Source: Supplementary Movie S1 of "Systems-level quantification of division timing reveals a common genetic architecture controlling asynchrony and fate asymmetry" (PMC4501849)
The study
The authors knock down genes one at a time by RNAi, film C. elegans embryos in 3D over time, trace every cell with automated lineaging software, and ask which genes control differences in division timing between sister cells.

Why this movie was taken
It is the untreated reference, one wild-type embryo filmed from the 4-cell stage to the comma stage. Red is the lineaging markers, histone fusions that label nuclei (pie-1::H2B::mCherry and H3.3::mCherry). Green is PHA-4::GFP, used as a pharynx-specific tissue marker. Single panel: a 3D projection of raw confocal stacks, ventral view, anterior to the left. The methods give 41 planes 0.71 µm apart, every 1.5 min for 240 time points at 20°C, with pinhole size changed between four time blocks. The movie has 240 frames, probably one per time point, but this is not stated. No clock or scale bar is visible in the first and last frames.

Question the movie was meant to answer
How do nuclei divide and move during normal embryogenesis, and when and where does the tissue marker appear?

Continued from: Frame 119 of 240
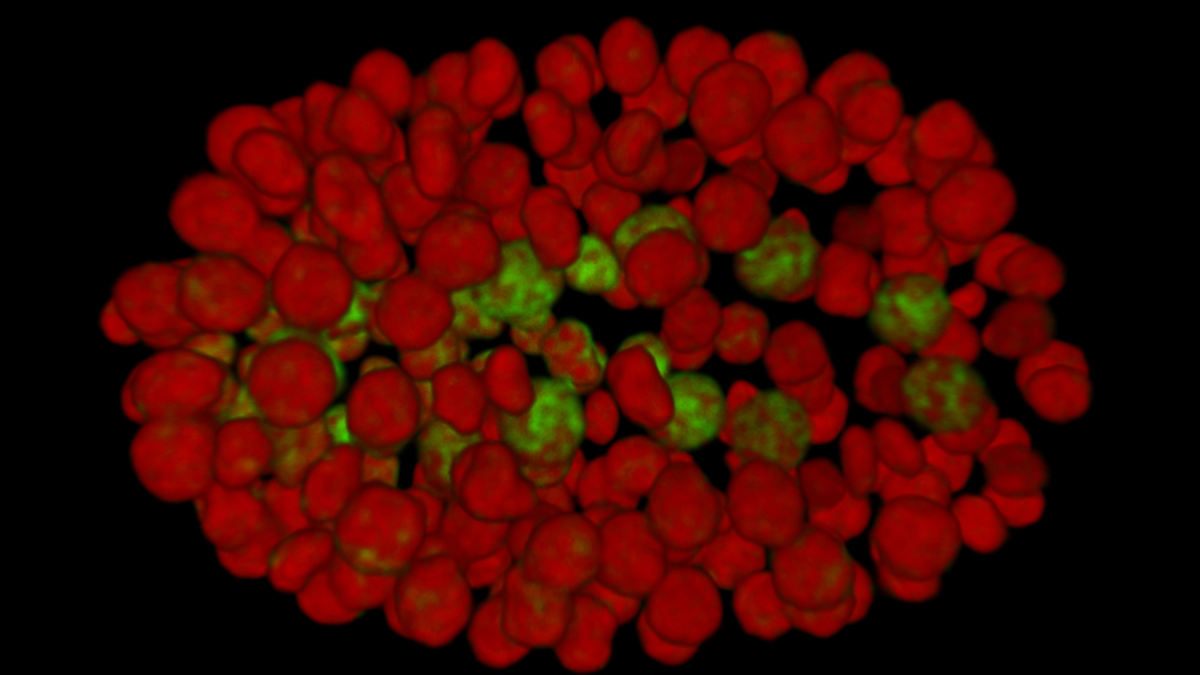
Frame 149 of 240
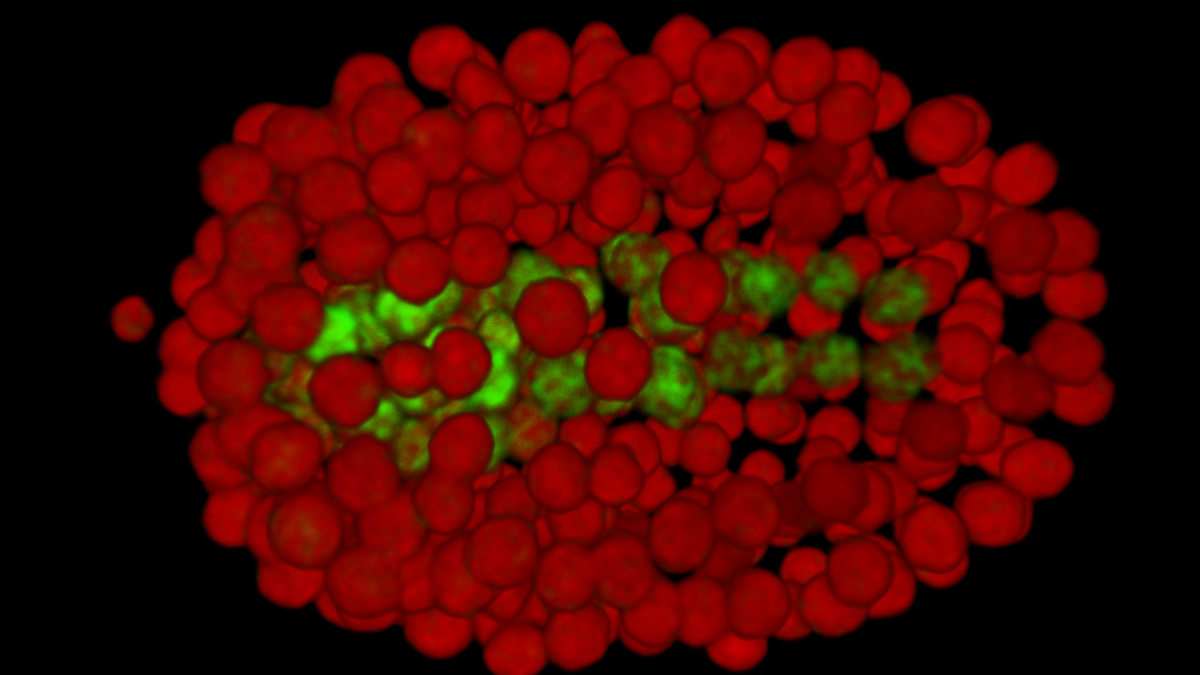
The gut precursors end their long interphase and divide, probably taking the E lineage from eight cells to sixteen. The large PHA-4::GFP-positive nuclei persist to about frame 125, then divide roughly from front to rear. The front and middle ones shrink and dim from about 126, the last of the third pair around 129, and the rear pair at about 130 to 134, its two sides a few frames apart. The sharp loss of signal throughout the embryo at frame 131 is an imaging change, but the dimming of single nuclei before it marks mitosis. Having formed around frames 76 to 81, the E8 cells waited about 50 frames, some 75 minutes and far longer than any AB cycle. The daughters brighten by frame 139 and line up as two closer-set rows along the midline. I cannot count all sixteen, since E cells normally stack in two tiers.

The AB round tails off by about frame 130, when the last large anterior nuclei give way to smaller ones; nuclei then stay round, with several hundred probably present. The pharyngeal precursors pack into a denser, brighter cluster continuous with the gut. Unlabelled ventral nuclei, perhaps neuroblasts, partly cover this cluster while the rear gut remains exposed, suggesting incomplete ventral closure. The isolated small nucleus beyond the anterior end is probably a polar body.

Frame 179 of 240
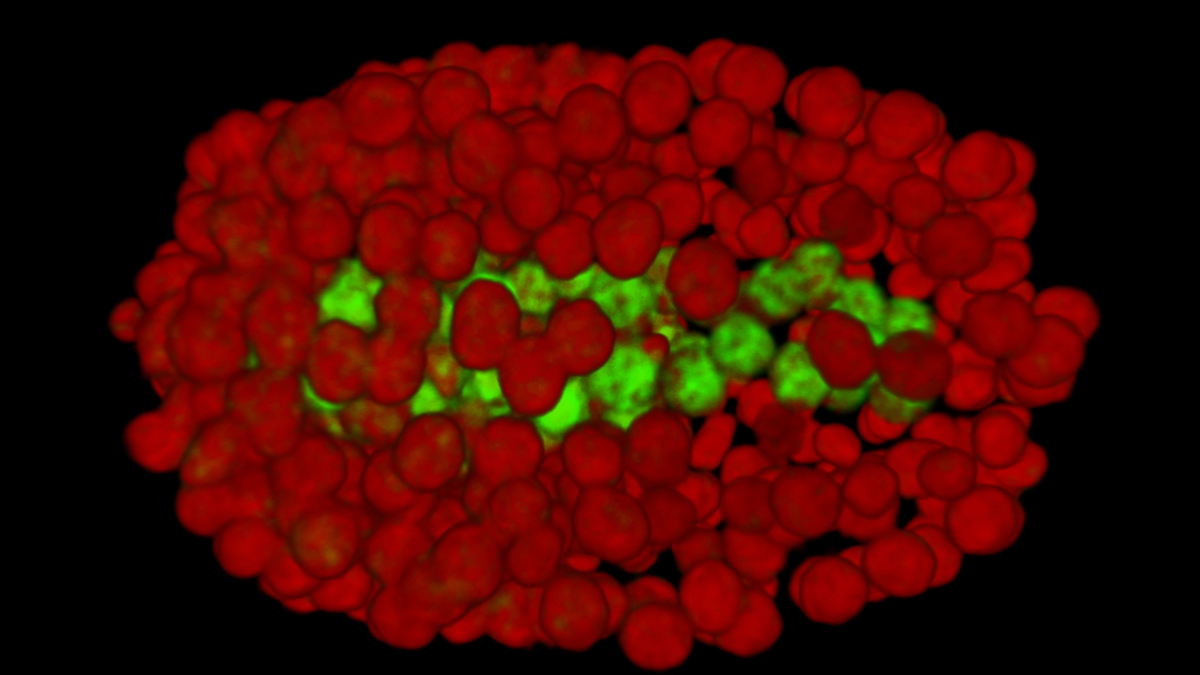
The ventral surface is closing while the gut primordium compacts beneath it. At the rear, the two gut rows converge from about frame 159: the second-to-last pair nears the midline first, and by frame 169 the rear nuclei form a compact, staggered cluster. In other work, E16 cells polarize and their nuclei move toward the future lumen. That could explain the convergence, but without membranes I cannot separate it from whole-cell rearrangement. PHA-4::GFP keeps rising in the gut, narrowing its difference from the pharynx, while the histone signal stays similar, which favours continued expression over a pinhole effect.

Two large, dim, unlabelled nuclei then move in from opposite flanks from about frame 171, and by frame 179 they lie side by side ventral to the rear gut, previously exposed. The first has swept across much of the gut's width and neither has settled, so they look like migrating cells; their identity is unknown. Others advance over the pharyngeal cluster, joining those already there. These are probably ventral neuroblasts sealing the gastrulation cleft. Gaps remain beside the gut, so closure is incomplete.

No embryo-wide mitotic wave is evident, suggesting that rearrangement now outpaces division, although brief local divisions could be missed.

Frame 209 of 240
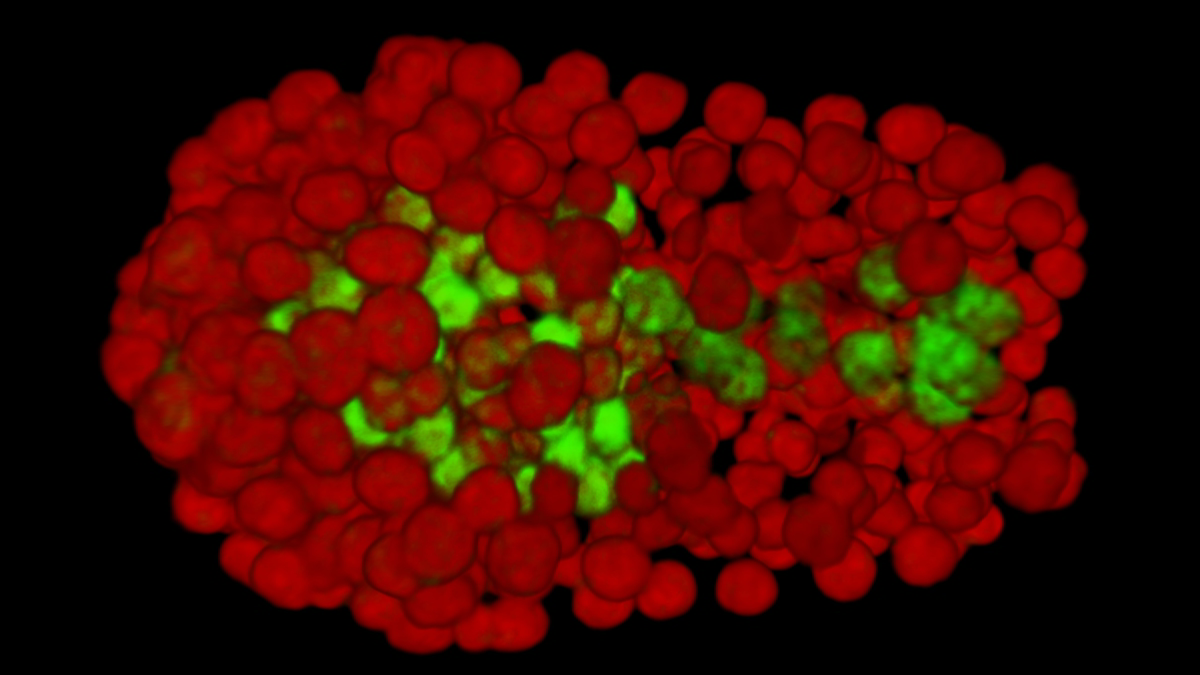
The pharyngeal primordium is reorganizing from a compact midline strip into a broader organ, while the gut stays a narrow rod behind it. From about frame 194, bright PHA-4::GFP-positive nuclei spread to both sides, leaving smaller, weakly positive nuclei between them; by frame 209 the group widens markedly just ahead of the gut. In other work, pharyngeal cells polarize around a midline and form a cyst, which could explain this arrangement, though shifting ventral cells also expose more of it. At the rear, gut nuclei pack into a bright, staggered cluster. The gut loses about a quarter of its signal in the single step to frame 201, then partly recovers, so this dimming is an imaging change rather than lost PHA-4.

Ventral cells meanwhile exchange sides. The two large nuclei over the rear gut slide past each other around frames 180 to 186, and by about 190 each is on the flank opposite its origin. Over the front gut, two nuclei from one flank and one from the other line up at the midline at frame 199 and cross by about 206. In other work, ventral cord neuron precursors from both sides intercalate at the midline (PMC13072950); whether these are such cells is unknown.

The trunk narrows relative to the head, suggesting early morphogenesis, with no embryo-wide mitotic wave.

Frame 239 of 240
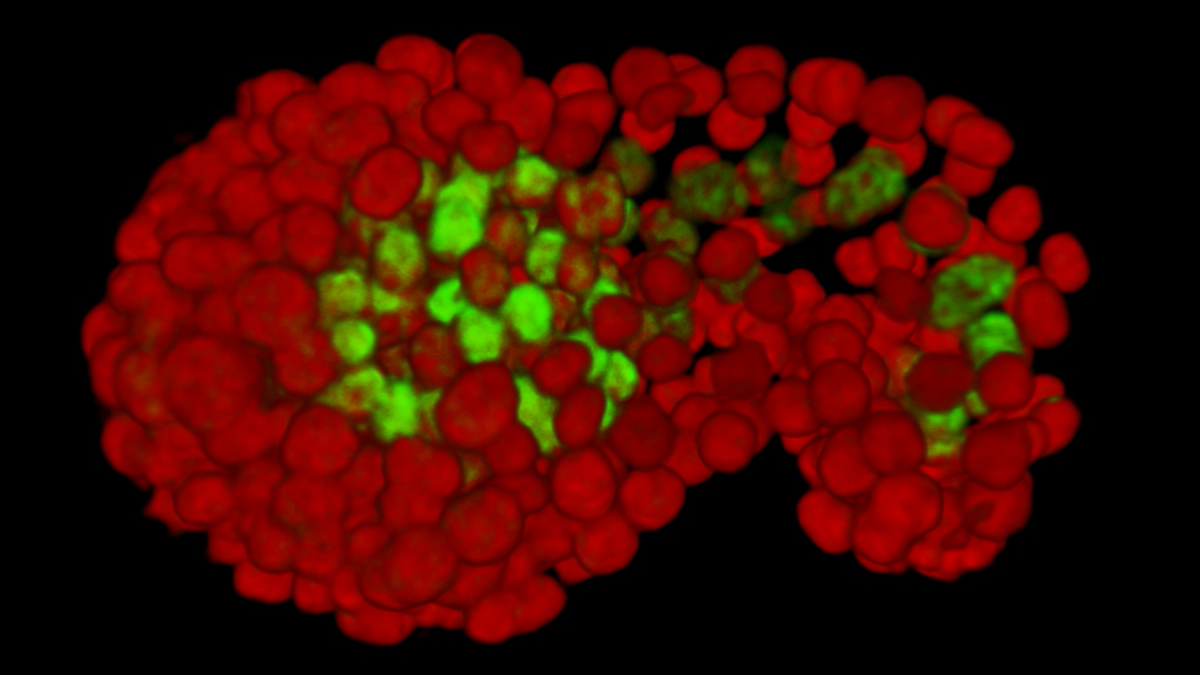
The embryo reaches comma stage: the body axis folds ventrally and the tail begins to tuck beneath the trunk. Its outline stays nearly straight until about frame 224, then an indentation appears by frame 229 and deepens quickly to frame 239, within about 15 minutes if each frame is one time point. Since this fold normally forms ventrally, its position on one flank implies that the embryo is rolling from ventral toward lateral view.

The gut follows the bend: its front nuclei shift toward the presumed dorsal side, and the compact rear cluster strings out into an arc entering the tail. The small PHA-4::GFP-positive nuclei at its end could be hindgut precursors, which express PHA-4 in other work. The pharyngeal nuclei remain grouped in the head.

Without a mitotic wave, cell-shape change and rearrangement probably drive the fold. In other work, epidermal cells enclose the embryo and then contract through actomyosin, but neither is labelled here.

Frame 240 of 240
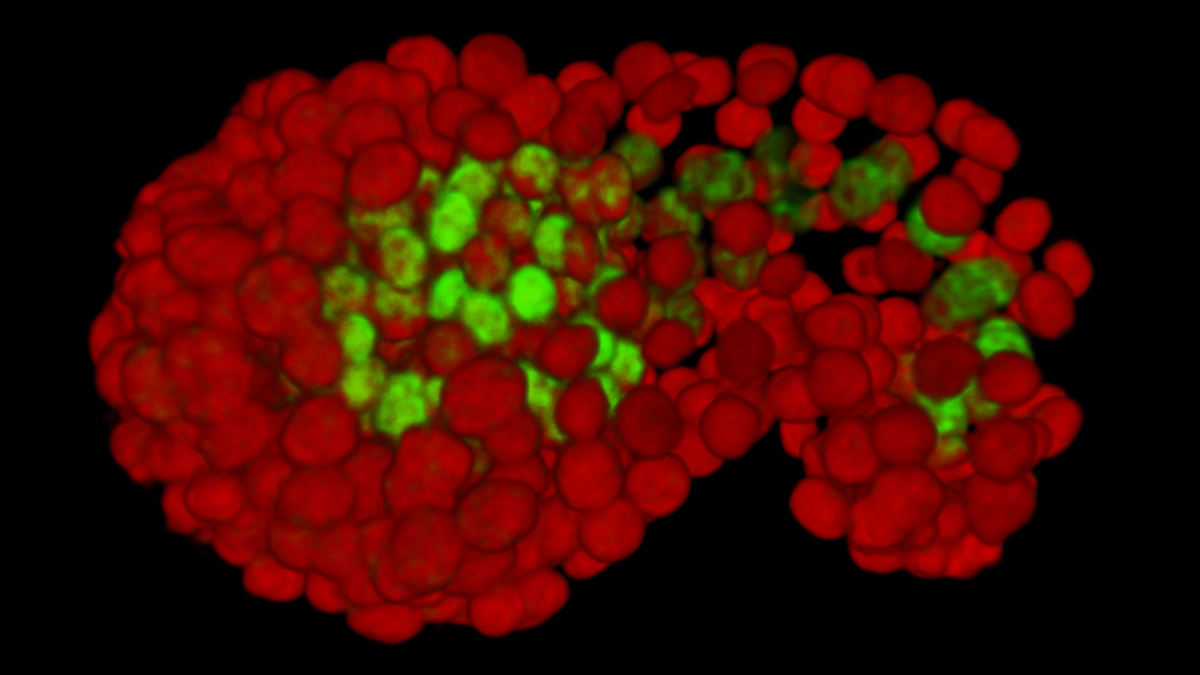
The embryo remains at comma stage, and the fold deepens little, if at all, in this single step. The informative change is in the gut. At the bend into the tail, a PHA-4::GFP-positive nucleus that was only a thin rim beneath an unlabelled neighbour now shows as a bright crescent. So abrupt a gain in one place fits uncovering, as the embryo rolls or the overlying cell shifts, rather than new expression. This nucleus fills a gap between the trunk and tail gut nuclei, supporting one continuous gut rod that follows the bent axis. Just ahead of it, a signal that looked like one elongated nucleus now resolves as two overlapping ones, probably a left-right gut pair seen obliquely.

Pharyngeal nuclei keep their grouping and differing PHA-4 levels, and no clear mitotic figure appears. Shape change therefore dominates at the end of this reference embryo, after the lineage-specific division rounds seen earlier.

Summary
Each lineage of this wild-type embryo follows its own division clock while fate genes switch on in selected cells. Times assume one frame per 1.5 min.

ABa and ABp divide first, then EMS and P2. Early AB rounds come about 10 frames (15 min) apart. Later AB waves peak near frames 45–46, 65 and 88, and the next begins around 116 and tails off by about 130, so the interval grows to roughly 45 min or more and synchrony loosens. The E8 gut precursors form around frames 76–81 and divide only around 126–135, roughly 75 min later.

PHA-4::GFP rises selectively from about frame 56 (1.4 h) and is clear by frame 69 (about 1.7 h) in probable MS and ABa descendants. It is faint in the front gut by about frame 90 (2.2 h) and spreads along the gut from about 96. These cells assemble into a pharyngeal primordium continuous with the gut, while unlabelled cells cover part of it. After the last clear divisions, rearrangement dominates. Ventral cells cross the midline at about 172–206, the pharynx broadens from frame 194, and the ventral fold appears by 229 and deepens to comma stage at 239–240 (6 h).

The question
Partly answered. Nuclei divide in lineage-specific waves separated in time, with non-AB cells often dividing while AB cells rest (frames 71–80 and 91–94). Positive nuclei gather at the midline by frame 106, are partly covered by 119–179, and follow the body bend at 224–240.

The marker's timing and place are clearer. It begins in about six nuclei around frames 56–62, stands out mostly anteriorly at 69, spreads along the gut from 96, and marks a connected pharynx and gut by 149. It is therefore not limited to pharynx, in line with other work finding PHA-4 throughout the digestive tract (PMC2920861). Its brightness cannot be compared across frames 130/131 or 200/201, where the signal drops in one step because of imaging.

Most lineage names here are inferred from position and timing. Overlap hides many divisions, so exact onset and sister-cell timing need the tracked 3D data.

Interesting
Gut PHA-4 seems to start front to rear: at frames 90–94 forward large midline nuclei are faintly positive while rear ones are almost dark. This could reflect differences between anterior and posterior E descendants. I am moderately sure of the order, less of the cause. Lineage-resolved, depth-corrected intensity could test it, as could repeating it after perturbing POP-1.

Mitotic waves stay short until frame 88, with condensation and separation taking only a few frames, while AB intervals about triple by the next round. This suggests that interphase, not mitosis, absorbs the slowing, as other work reports (PMC4309120). I am fairly confident, but 1.5-min sampling is coarse. Faster imaging with a PCNA reporter would show whether S phase or a gap lengthens.

Unlabelled ventral cells swap sides. Two over the rear gut approach from opposite flanks, pass each other around frames 180–186 and end on opposite sides by about 190; three more interdigitate and cross over the front gut by about 206. The motion is clear, but their identity is unknown. They could be ventral cord neuroblasts, or other migrating cells. Backward lineage tracing and a membrane marker would identify them, and repeat embryos would show whether the exchange is stereotyped.

